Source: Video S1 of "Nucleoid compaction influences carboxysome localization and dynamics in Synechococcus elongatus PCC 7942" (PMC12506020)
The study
The authors image carboxysomes (protein-based, carbon-fixing compartments), the nucleoid and the positioning proteins McdA and McdB in the rod-shaped cyanobacterium Synechococcus elongatus PCC 7942, comparing growing cells with cells in stationary phase, without phosphate, in prolonged darkness, or treated with a drug that acts on the nucleoid.

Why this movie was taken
It shows live cells in exponential growth, with no stress treatment, as the reference for a stationary-phase movie. Carboxysomes are cyan: the small Rubisco subunit RbcS is fused to mTurquoise2 and made from an extra gene copy alongside the normal one. The grey background appears to be phase contrast, showing the cell bodies. Cells lie on an agarose pad under a 100x objective. Single panel, 21 frames. The strain probably also carries mNeonGreen-tagged McdA or McdB, apparently not displayed here. The frame interval is not stated. The white scale bar is unlabelled, probably 2 µm as in the figures.

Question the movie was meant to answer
Where are the carboxysomes in exponentially growing cells, and how, if at all, do they move over time?

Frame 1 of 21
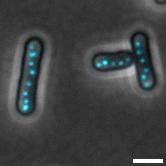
These rod-shaped cyanobacteria fix CO2 inside carboxysomes, protein shells packed with Rubisco and carbonic anhydrase, which concentrate CO2 around a slow enzyme. RbcS-mTurquoise2 co-assembles with native Rubisco, so each focus marks a carboxysome or an unresolved cluster.

Other work shows that McdA, a ParA-type ATPase, binds the nucleoid non-specifically in its ATP form. McdB on the carboxysome stimulates McdA's ATPase activity and releases it from the DNA, leaving a local McdA depletion. Carboxysomes then follow the McdA gradient across the nucleoid, which spreads them apart and gives both daughters a share at division. Neither protein nor the DNA is displayed here, so the movie tests the outcome: whether carboxysomes hold their places, jitter or travel while cells grow.

At the start, the carboxysomes are distributed along the whole cell length: about eight in the longest cell, five in the shortest and six in its neighbour. They form a slightly staggered single file near the long axis, as expected for cargo spread over an extended nucleoid. Spacing is imperfect, with a wider gap around the middle of the longest cell and closer foci toward one pole. Brighter foci probably hold more Rubisco or are unresolved neighbours, though focal height could contribute. One frame cannot reveal motion.

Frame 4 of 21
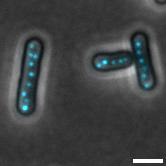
The carboxysomes make small local movements but keep their order along each cell, as expected if each is held loosely over its own stretch of nucleoid. In the longest cell, the fourth carboxysome from the end opposite the brightest polar focus shifts toward midcell by about 0.1 µm, if the bar is 2 µm, narrowing the wide gap noted earlier and evening its distances to both neighbours. A McdA gradient could pull it there, but one small step could also be diffusion. The bright second focus in that cell resolves into two side by side across its width, so the count there is at least nine; fission is not needed to explain it. The carboxysome next to the brightest pole dims and steps sideways, so the row there begins to zigzag.

The largest movement is in the shortest cell, near the pole touching its neighbour. One carboxysome crosses about 0.2 µm of the cell's width within one frame, and the next then closes on it, from about 0.5 to 0.3 µm. Mutual McdA depletion alone would predict the opposite, so local fluctuation can outweigh any spacing force over these few frames. No cell lengthens measurably.

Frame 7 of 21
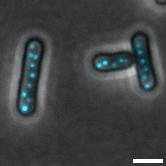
The carboxysomes keep fidgeting around nearly fixed addresses, and none overtakes another along the cell. In the longest cell, the carboxysome that moved toward midcell has kept its new place, and the central row remains almost evenly spaced. A lasting shift fits positioning on the nucleoid somewhat better than a chance excursion, though slow diffusion remains possible.

Several of the clearest movements run across the cell's width. The faint carboxysome beside the brightest polar one drifts sideways by roughly 0.1 µm if the bar is 2 µm, deepening the zigzag, and the middle one in the shortest cell moves a similar distance. The nucleoid probably offers room across its width. The two carboxysomes near the shortest cell's touching pole approach until they blend, then resolve again about 0.3 µm apart, so close approach is reversible.

In the third cell, one spacing widens and another narrows, each by less than 0.1 µm, so its row shows no net evening out. The carboxysome at that cell's pole opposite the brightest one dims sharply while the polar one at the other end brightens, so movement in depth, perhaps a slight tilt of the cell, is likelier than bleaching or Rubisco loss. The longest cell's side-by-side pair persists.

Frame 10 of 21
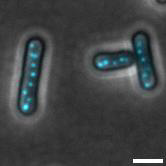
The carboxysomes still keep their order and approximate addresses, but individual neighbours can draw together as well as apart. In the longest cell, the side-by-side pair closes from about 0.3 µm, if the bar is 2 µm, into one broad focus, reversing the separation seen earlier. They probably drifted or turned until they overlap in projection, and fusion is not needed to explain it. This weakens the idea that mutual McdA depletion steadily pushes neighbours apart: it may set average spacing while leaving room for fluctuations across the nucleoid's width.

In the third cell, the carboxysome just past the middle, toward the brighter pole, has been fainter since early in the movie and now sinks almost to background over about three frames. The next carboxysome toward that pole, and the one at the opposite end, are also well below their starting brightness, while others in the cell are little changed. Several foci dimming together in one cell, with the longest cell steady, fits shifts in depth or a slight tilt better than bleaching or disassembly. Most carboxysomes otherwise move little, and no cell visibly lengthens, so there is still no long-range transport.

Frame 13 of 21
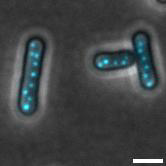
The carboxysomes keep jostling locally, and two ambiguous events now resolve. In the third cell, the carboxysome that had almost vanished just past the middle is bright again in the same slot, restoring an evenly spaced row of six. It therefore probably moved out of focus and back, and was neither bleached nor disassembled. In the longest cell, the merged pair separates again, to 0.35-0.4 µm across the cell's width if the bar is 2 µm, at least as wide as at any earlier time. Its approach was reversible overlap and not fusion.

The largest rearrangement is in the shortest cell, near the pole touching its neighbour. Two carboxysomes that lay nearly in line with the long axis swing over successive frames until they sit diagonally, about 50° off it, while staying 0.3-0.35 µm apart. The brighter one does most of the moving, returning across the width to about where it began the movie. They probably wander sideways over the nucleoid while mutual McdA depletion, or simple crowding, keeps them apart. Local order along the axis is thus looser than the overall distribution, which remains cell-wide.

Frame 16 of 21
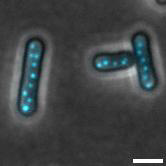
The carboxysomes keep their addresses, and the longest cell's closest pair now holds its spacing where it earlier opened and closed. Its two members stay resolved about 0.35 µm apart (if the bar is 2 µm) in every frame and turn only slightly, ending almost squarely across the cell's width. This steadier, wider spacing would suit two carboxysomes that have settled at a preferred distance through mutual McdA depletion, but slow diffusion or rotation about each other in depth could look the same.

In the shortest cell, the pair near its neighbour stays diagonal but closes from about 0.35 to 0.25 µm and partly blends together, so the spacing described earlier is not firmly maintained there. Two pairs at similar distances therefore behave differently, which argues against one rigid spacing rule at this scale. In the third cell, the row of six persists while individual foci brighten or dim, probably through small changes in depth. No carboxysome travels between regions and no cell measurably lengthens, so cell-wide distribution coexists with continual local motion.

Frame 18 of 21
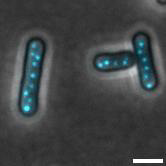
The carboxysomes keep their regional addresses while neighbours rearrange within them. In the longest cell, the pair lying squarely across the cell's width turns diagonal: one member edges toward the nearby pole and the other toward midcell, each by just under 0.1 µm if the bar is 2 µm. Their separation grows from about 0.35 to 0.4 µm, but the member moving toward midcell closes on the next carboxysome, from nearly 0.6 to 0.5 µm, so one spacing widens at the expense of another. That looks more like each carboxysome jittering within its stretch of nucleoid than a coordinated correction of spacing, although McdA gradients could still set the limits. The member nearing midcell also brightens, probably by moving into focus.

In the third cell, the carboxysome at the pole opposite the brightest one, which had dimmed earlier, is bright again, which argues against bleaching or Rubisco loss there. That cell's row of six persists. In the shortest cell, the blended pair becomes easier to resolve again and the rest barely changes. No carboxysome crosses between regions.

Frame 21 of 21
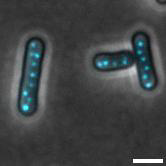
The carboxysomes end the movie still fluctuating around their regional positions. In the longest cell, the lopsided pair rights itself: the brighter member, which had edged toward midcell, moves back toward the nearby pole by just under 0.1 µm (if the bar is 2 µm), mostly within one frame. The pair again lies nearly across the cell, and the gap to the next carboxysome reopens from roughly 0.5 to 0.6 µm. This fits a restoring pull up the McdA gradient, but a random walk could also return. Its partner fades, probably by moving in depth.

The third cell keeps its row of six, and most of them end at or above their starting brightness, so the earlier dimming was not bleaching. The shortest cell's end pair turns closer to side by side. Across the movie, no carboxysome visibly travels between regions and no cell measurably lengthens. Unstressed cells thus combine cell-wide distribution with small local motion, part of it reversing and part leaving lasting shifts of about 0.1 µm. Without visible McdA, McdB or DNA, or a known frame interval, the movie cannot separate active positioning from passive caging or slow diffusion; the stationary-phase movie will show whether this behaviour changes with growth state.

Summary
In other work, carboxysomes coated with McdB release the ATPase McdA from the nucleoid beneath them, then follow the remaining McdA (PMC6328274). This spreads the carbon-fixing compartments along the cell. The movie shows only the cargo, in three unstressed cells, and frame numbers stand in for time.

In frame 1, carboxysomes occupy the whole length of each cell. In the longest cell, one shifts toward midcell by frame 4 and keeps its new place, while a broad focus resolves into a pair. The row near its brightest pole begins to stagger at frame 2 and stays zigzag from about frame 5. The pair opens and closes, overlapping again at frame 10, then stays about 0.35-0.4 µm apart from frame 11 on (if the bar is 2 µm). In the shortest cell, two neighbours near one pole close up by frame 4, blend at frame 5, swing diagonal by frame 13 and partly blend again at frame 16. The third cell keeps six carboxysomes; several dim together, one almost vanishing near frame 10, and recover, probably after movement in depth or a slight tilt. At frame 21 the overall distribution persists, without visible long-range transport or measurable growth (about 1% or less in the two larger cells), so the movie probably covers a small part of a cell cycle.

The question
Carboxysomes are spread along the length of exponentially growing cells, roughly single file with staggered stretches, and they make small movements around regional positions. The movie answers this clearly for these three cells over this unknown time span. Frames 1 and 21 show the persistent distribution. Typical displacements grow from under 0.05 µm between frames to about 0.1 µm across the movie; the largest are 0.1-0.2 µm. Some reverse and some last. The smallest steps are near what such images can resolve.

It answers how they move only partly. Their restricted range fits McdA/McdB positioning, but passive caging could look similar, and because displacement is still growing slowly at the end, so could slow diffusion. Without a frame interval, diffusion rates cannot be calculated, and without visible McdA, McdB or DNA, the cause remains untested. Comparison with stationary phase is also still needed.

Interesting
1. Carboxysomes near the longest cell's brightest pole change from nearly in line (frame 1) to a zigzag that lasts from about frame 5 to 21. Zigzag or hexagonal arrangements are known in this species, mostly where carboxysomes are crowded for the cell's length, and have been attributed to McdAB (PMC6328274). Here one row seems to adopt this arrangement during the movie. I am confident of the arrangement, less of the cause. Three-dimensional tracking with labelled DNA, with and without McdA, would test it.

2. Close pairs approach until they blend and then separate (longest cell, frames 7-11; shortest cell, frames 4-7), so carboxysomes probably do not stick together on contact. The longest cell's pair also ends wider apart than it began, as two neighbours settling at a preferred distance might. Confidence is moderate, because overlap in depth could mimic contact. Fast three-dimensional super-resolution tracking, including in cells lacking McdB, would distinguish these.

3. The brightest carboxysome in the longest cell stays near one pole throughout and moves less than its faint neighbour, and the shortest cell also keeps its brightest foci near one pole. Greater Rubisco content, clustering, older carboxysomes or polar confinement could explain this. The asymmetry is clear, but its meaning is speculative. Pulse-labelled Rubisco, lineage tracking and correlative electron tomography would test age, content and clustering.

